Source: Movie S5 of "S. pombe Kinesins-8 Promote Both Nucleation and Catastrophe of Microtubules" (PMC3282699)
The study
The authors study how the kinesin-8 motors Klp5 and Klp6 of Schizosaccharomyces pombe act on microtubules, using purified motor proteins and tubulin in vitro and time-lapse imaging of living cells that lack one of the motors.

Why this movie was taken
It belongs to a live-cell set comparing interphase microtubules in wild type, klp5-deleted and klp6-deleted strains. This is the klp6 deletion (Δklp6). The cell expresses GFP fused to α2-tubulin (atb2), so microtubules appear bright on a dark background; there is one greyscale channel and one panel. Fluorescence microscopy at 25°C; by the methods, each frame is a maximum intensity projection of 8 z-sections 0.6 µm apart, and images were deconvolved. One frame every 4 s, with a printed clock from 0 to 200 s. Pixel size 0.107 µm; the white scale bar is not labelled, but would be about 5 µm at that pixel size.

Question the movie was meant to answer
In a cell without Klp6, how are the interphase microtubules arranged, and how do their tips behave over time, including at the cell ends?

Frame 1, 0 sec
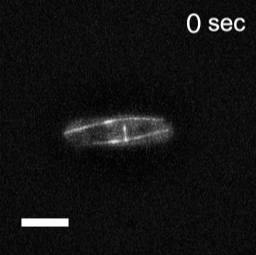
This is a rod-shaped fission yeast cell in interphase, whose microtubules, reported by GFP-α2-tubulin, form antiparallel bundles along its long axis. In wild-type cells, minus ends overlap near the nucleus while plus ends grow outward, usually pause at the cell tips, then undergo catastrophe and shrink back. This cycling centres the nucleus and delivers polarity factors to the growing ends. Klp5 and Klp6 normally work together as a plus-end-directed kinesin-8 that, in earlier genetic work, promotes catastrophe. Without Klp6, plus ends might linger at the cell ends, or grow on and bend around them; the movie can test this.

At the start, two long bundles run through a cell about 11–12 µm long. Each has a brighter mid-cell segment, probably the antiparallel overlap. One bundle spans most of the cell, with one tip at the cell end and the other stopping short of the opposite end. The second bundle nearly reaches that opposite end, but its other tip lies well inside the cell. No tip visibly curls around an end. A short rod, about 1.5–2 µm, crosses the cell middle from the second bundle; it is probably a newly nucleated or misaligned microtubule, since the long cytoplasmic bundles argue against a mitotic spindle. One frame cannot say which tips are growing, paused or shrinking.

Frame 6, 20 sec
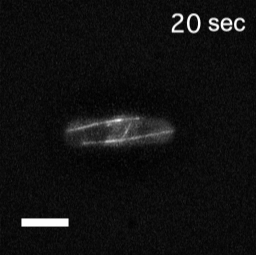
The upper bundle is losing one arm by depolymerisation while other tips grow, so rapid shrinkage still occurs without Klp6. Its tip that had stopped short of the cell end retreats about 2.6 µm in 20 s, near 8 µm/min. It is already shrinking by 4 s, so its catastrophe came at or before the start and its site is unknown; it may have touched the end earlier.

The lower bundle lengthens both ways: its inner tip advances about 1 µm, near 3 µm/min, and its other tip reaches the cell end without curling. The upper bundle's opposite tip stays at its cell end while its bright overlap stretches. The overlap's leading edge moves about 0.9 µm away from that end, but its trailing edge stays put, with a faint fork from 12 s. Probably plus-end growth at the occupied end pushes one microtubule inward past a partner, rather than moving the bundle as one rigid body.

The short rod swings about its base on the lower bundle and dims, suggesting a flexible attachment at one end.

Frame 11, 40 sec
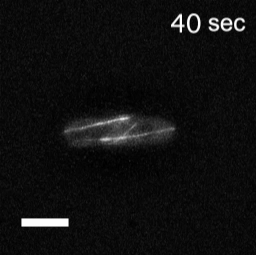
The upper bundle's shrinking arm stops depolymerising once it reaches the bright overlap, at about 28 s, leaving a bundle with one long arm. In wild-type cells, shrinkage often halts at overlaps, where CLASP (Cls1/Peg1), recruited by the bundler Ase1, promotes rescue. Something similar probably protects this stub, which shows no clear regrowth yet. A brighter stretch now also spreads from the overlap into the long arm, toward its occupied end, so a second microtubule is probably elongating along the first.

Both bundles keep a tip against a cell end, with no catastrophe or curling. The upper tip has stayed there for 40 s and the lower bundle's outer tip for at least 20 s; wild-type cells average 0.9 ± 0.4 min (PMC4154295). The lower bundle's bright segment moves about 0.5 µm away from its occupied end, and the upper overlap's leading edge moves similarly. Such drift of tubulin banding reports continued growth against the cortex (PMC6216294), so these tips are probably pushing rather than paused.

The lower bundle's dim inner arm advances little after 28 s, still about 1.5 µm from the opposite end. It fades along its whole length to roughly half its earlier signal by 40 s, while the other arm stays as bright. The short rod keeps its base but leans further toward the bundle axis, probably through crosslinkers, motors or passive pivoting.

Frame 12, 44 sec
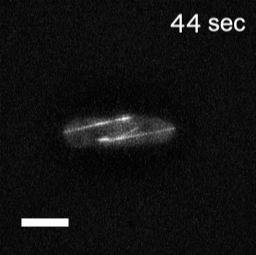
The lower bundle completes the loss of its dim inner arm in this 4 s interval, leaving the bright segment as that side's end. The arm's tubulin signal had already been fading and now falls to the cytoplasmic level, while the bundle's other arm keeps most of its brightness. About 2 µm of polymer is gone since the arm's tip was last distinct at 36 s, an average near 16 µm/min. That is faster than the 8 µm/min of the upper bundle's arm but within the wild-type spread of 12.2 ± 5.6 µm/min (PMC4154295). Depolymerisation after catastrophe is therefore possible. Fading along the whole arm is less easily explained by one shrinking tip, so detachment or leaving focus cannot be excluded. It is not seen touching the cell end first.

The short rod keeps its length, near 2 µm, while its angle to the lower bundle roughly halves. It is therefore pivoting rather than shrinking, probably being zippered into alignment by crosslinkers such as Ase1 or by a motor, though passive swinging remains possible.

Both tips occupying opposite cell ends stay put without curling, and the upper stub still shows no regrowth.

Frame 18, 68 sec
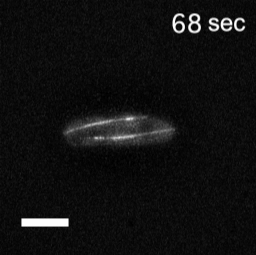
The upper bundle is rescued: the arm that had shrunk back to the overlap now regrows as a thin, dim extension, probably one or a few microtubules. Its tip advances about 1.6 µm in 24 s or 4 µm/min, toward the unoccupied cell end, while the bright overlap shifts only about 0.4 µm. Growth therefore comes mainly from tip polymerisation, consistent with the suspected CLASP-dependent rescue. In its long arm, the edge of the brighter stretch advances about 1 µm toward the occupied end, so a second microtubule probably grows along the first. The bundle also bows gently, perhaps from the curved cortex or from compression.

The short rod closes its angle and merges with the lower bundle by about 52 s; crosslinkers probably zippered it in. From about 60 s, a microtubule within that bundle starts to depolymerise. A gap opens beside the inner bright segment and its far edge retreats toward the bundle's occupied end, at about 8 µm/min. The inner segment is thereby left as a separate bright spot. A dim stub, perhaps regrowth of the lost arm, extends about 1 µm beyond it.

Both occupied tips stay at the cell ends, the upper for 68 s, without catastrophe or curling.

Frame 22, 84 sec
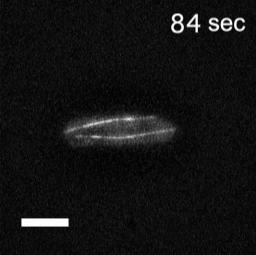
The lower bundle loses an internal microtubule while both bundles rebuild their missing arms. The gap that opened beside the inner bright spot travels through the mid-cell segment where the short rod had merged. Its edge retreats steadily by about 2.3 µm in 16 s, near 8 µm/min, until that extra brightness is gone by 84 s. The rate and direction match end-on depolymerisation seen in the upper bundle, probably including the polymer of the absorbed rod, with the partner microtubule left intact.

The upper bundle's rescued arm grows another 0.8 µm in 16 s, about 3 µm/min, while its bright overlap stays almost still. The lower bundle's dim inner stub also extends by about 0.9 µm, to within roughly 1 µm of the opposite cell end. About 0.3 µm of that advance can be explained by the whole bundle being pushed away from its occupied end, since the inner bright spot shifts by that amount; the rest is tip growth, from a rescued microtubule or a new one.

The occupied tips persist at opposite cell ends, the upper for 84 s and the lower for at least 64 s, without catastrophe or curling. Prolonged dwell would fit weakened catastrophe promotion without Klp6, but two tips cannot establish it.

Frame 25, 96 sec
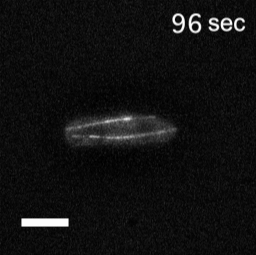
The upper bundle's long arm loses one of its microtubules. The brighter stretch that had grown along this arm retreats by about 2.5 µm between 84 and 96 s, near 11 µm/min, while the dimmer microtubule beside it still reaches the cell end. One microtubule in a bundle can therefore undergo catastrophe without its neighbour, and here it does so inside the cell, away from the end. At 96 s the arm straightens and its tip slides about 0.3–0.4 µm sideways along the end. A single microtubule would carry less compressive load, so slippage or relief of compression fits, which favours compression over passive cortex-following as the cause of the earlier bow.

The same bundle's rescued arm stops lengthening after its steady regrowth. Its tip changes by no more than about 0.2 µm in 12 s, where the previous 3 µm/min would have added 0.6 µm. The plus end has probably paused where the side cortex begins to taper, well short of the cell end, though a brief pause unrelated to contact is equally possible.

The lower bundle's dim arm adds about 0.4 µm, near 2 µm/min, and comes within roughly 0.5–1 µm of the cell end. Its other tip remains at the opposite end without curling, now for at least 76 s.

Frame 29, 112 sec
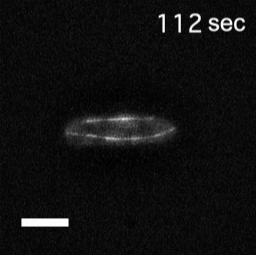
The upper bundle's long-dwelling plus end undergoes catastrophe, showing that a tip can leave the cell end and shrink fast without Klp6. It still touches the end at 96 s, has left it by 100 s, and retreats about 2 µm by 112 s, near 8 µm/min, matching the earlier shrinkage. Its visible dwell lasted at least 96 s, longer if contact preceded the movie, against a reported wild-type mean of 0.9 ± 0.4 min (PMC4154295). Its neighbour in the same arm finished shrinking by about 100 s, so this last microtubule had borne the compression alone, which may have helped trigger its catastrophe, as load does in other systems. The bundle now swings parallel to the side cortex, freed from that end. Its opposite arm stays nearly paused.

The lower bundle's regrowing arm reaches the cell end by about 104–108 s, so this bundle now spans the whole cell. Its bow then nearly doubles, to about 0.9 µm, probably because it grows against both ends and buckles, though cortical guidance may contribute. Neither tip visibly curls around.

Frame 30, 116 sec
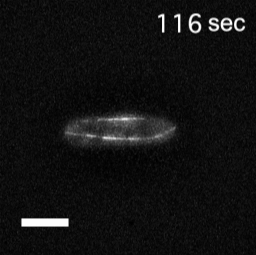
The upper bundle now depolymerises from both sides, because its paused, rescued arm has also undergone catastrophe. Each arm loses about 1–1.2 µm in 4 s, and the bundle shortens from roughly 7 to 5 µm while its bright overlap stays in place, which argues against sliding. The apparent 15–18 µm/min is about twice the earlier shrinkage. With one interval and dim tips this rate is uncertain, and loss of a faint distal segment could exaggerate it. A weak patch of tubulin signal remains near one former tip, perhaps a fragment or a dim microtubule left behind.

The rescued arm never reached the cell end, so without Klp6 catastrophe can still occur away from it. The pause beforehand may have reflected contact with the tapering side cortex or a weakening GTP cap.

The lower bundle still spans the cell, with both tips held at the ends, its bow maintained and no curling. The two bundles therefore switch independently in the same cytoplasm.

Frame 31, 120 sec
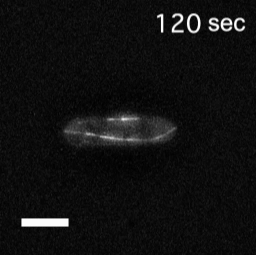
The upper bundle keeps depolymerising from both sides, shrinking from about 5 to 3.4 µm in 4 s while its bright overlap stays in place. The arm nearer the faint leftover patch loses about 1 µm, near 15 µm/min; the opposite arm loses about 0.5 µm, near 8 µm/min. The faster rate now recurs on one side, so flicker alone is a less likely explanation. Several staggered ends or breakage could still exaggerate it. The remaining bundle is little more than the overlap and short stubs, where the earlier arm was rescued, so this is the next test of whether overlap protection stops shrinkage. The leftover patch is fainter and less line-like, which favours residual polymer disassembling over a stable microtubule.

The lower bundle still touches both ends without curling. Its bow deepens slightly, perhaps to 1.1–1.2 µm, consistent with continuing compression, though so small a change could be lateral wobble.

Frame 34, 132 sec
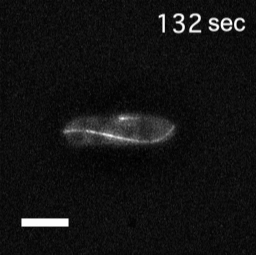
The upper bundle's overlap passes the protection test: the faster-shrinking arm loses about 1.1 µm in 8 s, near 8 µm/min, then stops at the bright overlap by 128 s. Shrinkage also halted at the overlap at about 28 s, so this repeat fits local stabilisation, probably through Ase1-bound CLASP, working without Klp6. The opposite stub dips by about 0.5 µm and reappears as a dim extension by 132 s. This could be early regrowth, but is too faint to call a rescue. The leftover patch is no longer distinct, as expected for disassembling polymer.

The lower bundle still touches both cell ends, but its simple bow becomes a shallow S. Its contour lengthens by perhaps 0.2–0.4 µm, so it is probably still polymerising under compression and buckling. The gap between its two inner bright segments fills in and its regrown arm brightens, so a second microtubule is probably growing along that arm and stiffening it. The end region on the other side bends more steeply as its tip slides about 0.4 µm along the curved cortex. This is the clearest deflection of a tip at a cell end so far, though it has not curled back into the cell.

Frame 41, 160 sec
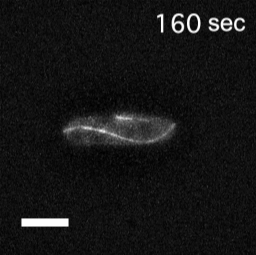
The upper bundle is rescued again: the dim extension seen at 132 s proves to be true regrowth, lengthening steadily by about 1 µm in 28 s, near 2 µm/min. The other side, where shrinkage stopped at the overlap, advances only about 0.3 µm. The bright segment itself grows from roughly 0.9 to 1.6 µm, so a second microtubule is probably elongating along the first, or was newly nucleated there; sliding alone should not lengthen both. This is the bundle's second shrinkage to the overlap followed by rescue without Klp6.

The lower bundle stays wedged between both ends while its S deepens: the bend near the regrown arm's end rises about 0.3 µm. Its tubulin banding creeps away from the steeply bent end at only about 0.2–0.6 µm/min, against 1.0–1.3 µm/min before this bundle was held at both ends. The same tip therefore probably keeps adding subunits but is slowed by load, with part of its growth taken up by bending. Between 152 and 160 s the mid-cell stretch dims stepwise, perhaps as one microtubule within the bundle shortens. The tips have now dwelt at least 140 and 52 s without curling back.

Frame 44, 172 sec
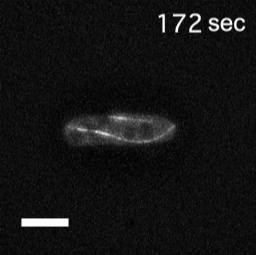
The upper bundle now regrows from both sides. The arm that had barely advanced since its shrinkage stopped at the overlap lengthens by about 0.7–0.8 µm in 12 s, near 4 µm/min, as a thin extension beyond the bright overlap. The opposite arm adds only about 0.3 µm. Because the overlap stays nearly in place while both tips move outward, polymerisation explains this better than sliding of the whole bundle. Both sides have therefore been rescued without Klp6.

The lower bundle loosens at its regrown arm's end. The hump there flattens, mostly by 164 s, as that tip slides about 0.7 µm along the cortex. The distal arm's tubulin signal falls to about half, and the contour shortens by about 0.5 µm. This is best explained by loss of one of the arm's microtubules, leaving a weaker arm that slips, although focus may contribute to the dimming. The bright segments shift about 0.5 µm toward that end, the fastest push in the movie, as expected if the opposite plus end is still growing and now meets less resistance. That tip remains at its steeply bent end, now for at least 152 s, without curling back.

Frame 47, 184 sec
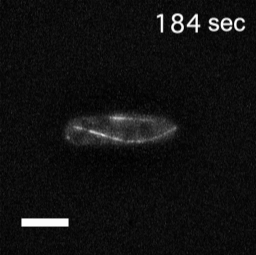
The lower bundle is losing its straight hold on one cell end, after roughly 70 s of contact by its regrown arm. The dim stretch beyond the bright segment, about 1 µm long at 172 s, is no longer distinct at 184 s, leaving the visible tip about 0.8–1 µm inside that end. With the earlier dimming, this favours catastrophe of the arm's remaining distal microtubule. However, a dim patch lies on the cell-end cortex just beyond the tip at 180 s, and a small spot sits further round that cortex at 184 s. A last faint microtubule may therefore be bending around the end, or a fragment may remain there.

The bright segments move about 0.5–0.6 µm toward the vacated end, and the steep bend on the other side relaxes. Removing one support probably lets stored compression relax while the opposite plus end, still at its cell end after at least 164 s, pushes the bundle across. The arm behind that tip lengthens by perhaps 0.5 µm, consistent with growth, and does not curl back.

The upper bundle changes little, so both rescued arms have paused well short of the cell ends.

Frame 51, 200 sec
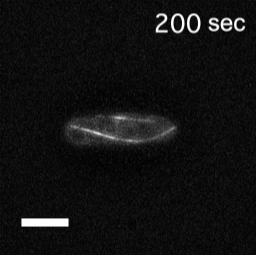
The lower bundle is re-extending toward the end it left. Its visible tip holds roughly still until 196 s, then advances about 0.3–0.4 µm by 200 s, stopping about 0.5 µm short. The dim stretch behind that tip fills into a continuous line and the contour becomes smoother, so a lattice that lost one microtubule has probably been regrown or overlapped by sliding, though one step cannot prove rescue. The opposite plus end remains at its cell end, now for at least 180 s, without curling.

A small tubulin spot on the vacated end's cortex shifts position from 184 to 196 s and is gone by 200 s. At 188 s a faint arc joins it to the arm's tip, forming a hook. This looks most like a dim microtubule tip briefly curled around the cell end, although a loose fragment of the lost arm cannot be excluded. Simple catastrophe at 184 s is therefore less certain.

The upper bundle's longer arm stays paused; its other side shows only a faint extension.

Over 200 s, this Δklp6 cell keeps catastrophe and rescue, yet two tips dwell well beyond the wild-type mean of 0.9 ± 0.4 min (PMC4154295). Longer dwell is established for cells lacking both Klp5 and Klp6 (PMC6216294), so the direction fits, but one cell cannot measure the effect.

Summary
In this interphase Δklp6 cell, two probably antiparallel microtubule bundles switch independently between growth and shrinkage, with bright mid-bundle segments, probably overlaps, acting as stable bases. The upper bundle lost one arm at about 8 µm/min until shrinkage stopped at the overlap (28 s), then regrew it at 3–4 µm/min (44–84 s). In its long arm, an inner microtubule shrank first (84–100 s); the plus end held at the cell end for at least 96 s then underwent catastrophe by 100 s, and the rescued arm followed by 116 s. Both stopped at the overlap by about 132 s; regrowth resumed but stalled well short of the ends. The lower bundle faded and lost a dim arm (24–44 s), absorbed a short rod (52 s), and lost an internal microtubule at 8 µm/min (60–84 s). It regrew the arm and spanned the cell by 104–108 s, then bowed and became S-shaped (112–160 s) as it grew against both ends. It relaxed when one arm lost polymer and slipped (160–184 s), then re-extended by 200 s.

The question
The movie answers in part. It clearly shows the arrangement: two long bundles along the cell axis, with probable mid-cell overlaps (0, 68 s). Tips still undergo catastrophe and rescue, at rates close to reported wild type (growth 3.5 ± 1.2, shrinkage 12.2 ± 5.6 µm/min; PMC4154295). What stands out is time at the ends: at least 96 s (0–96 s), at least 180 s (20–200 s) and roughly 70 s. The reported wild-type mean is 0.9 ± 0.4 min (PMC4154295), and contacts followed in the companion wild-type movie lasted about 25–60 s. In the second Δklp6 movie, a tip stayed at an end for nearly 300 s. Longer dwell is known for cells lacking Klp5 and Klp6 (PMC6216294), so the direction fits, though a few cells do not measure the effect. Catastrophe also occurred away from the ends (84, 116 s). One tip bent steeply along its end (132–160 s); another may have hooked around its end (184–196 s), whereas Δklp5 cells show plain curling.

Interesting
First, the tip that stayed longest was not paused. Tubulin banding in the lower bundle moved away from it throughout: about 1.0–1.3 µm/min until 120 s, 0.2–0.6 µm/min while both ends were wedged, then 2.5–2.9 µm/min after the other end let go (160–184 s). Such banding drift reports growth into the cortex (PMC6216294). Probably this plus end kept growing and slowed under load. Confidence is high for the movement, moderate for load as the cause; severing the opposite arm with a laser should restore fast movement at once.

Second, the upper bundle stopped shrinking at its overlap and regrew after both episodes (28 and about 128 s). Overlap-bound CLASP may make this rescue site independent of Klp6. Confidence is high for the stops, moderate for the mechanism; imaging Ase1 and Cls1/Peg1 with tubulin, and inactivating a conditional cls1 allele in Δklp6, would test it.

Third, microtubules within one bundle switch separately: an inner one shrank at about 11 µm/min while its neighbour still held the end (84–96 s), and another shrank inside the lower bundle (60–84 s). The survivor of the first pair left the end soon after, perhaps because it then carried the load alone. Confidence is high for the separate losses, low for that cause; plus-end imaging with Mal3 in many bundles would show whether catastrophes cluster after a partner's loss.

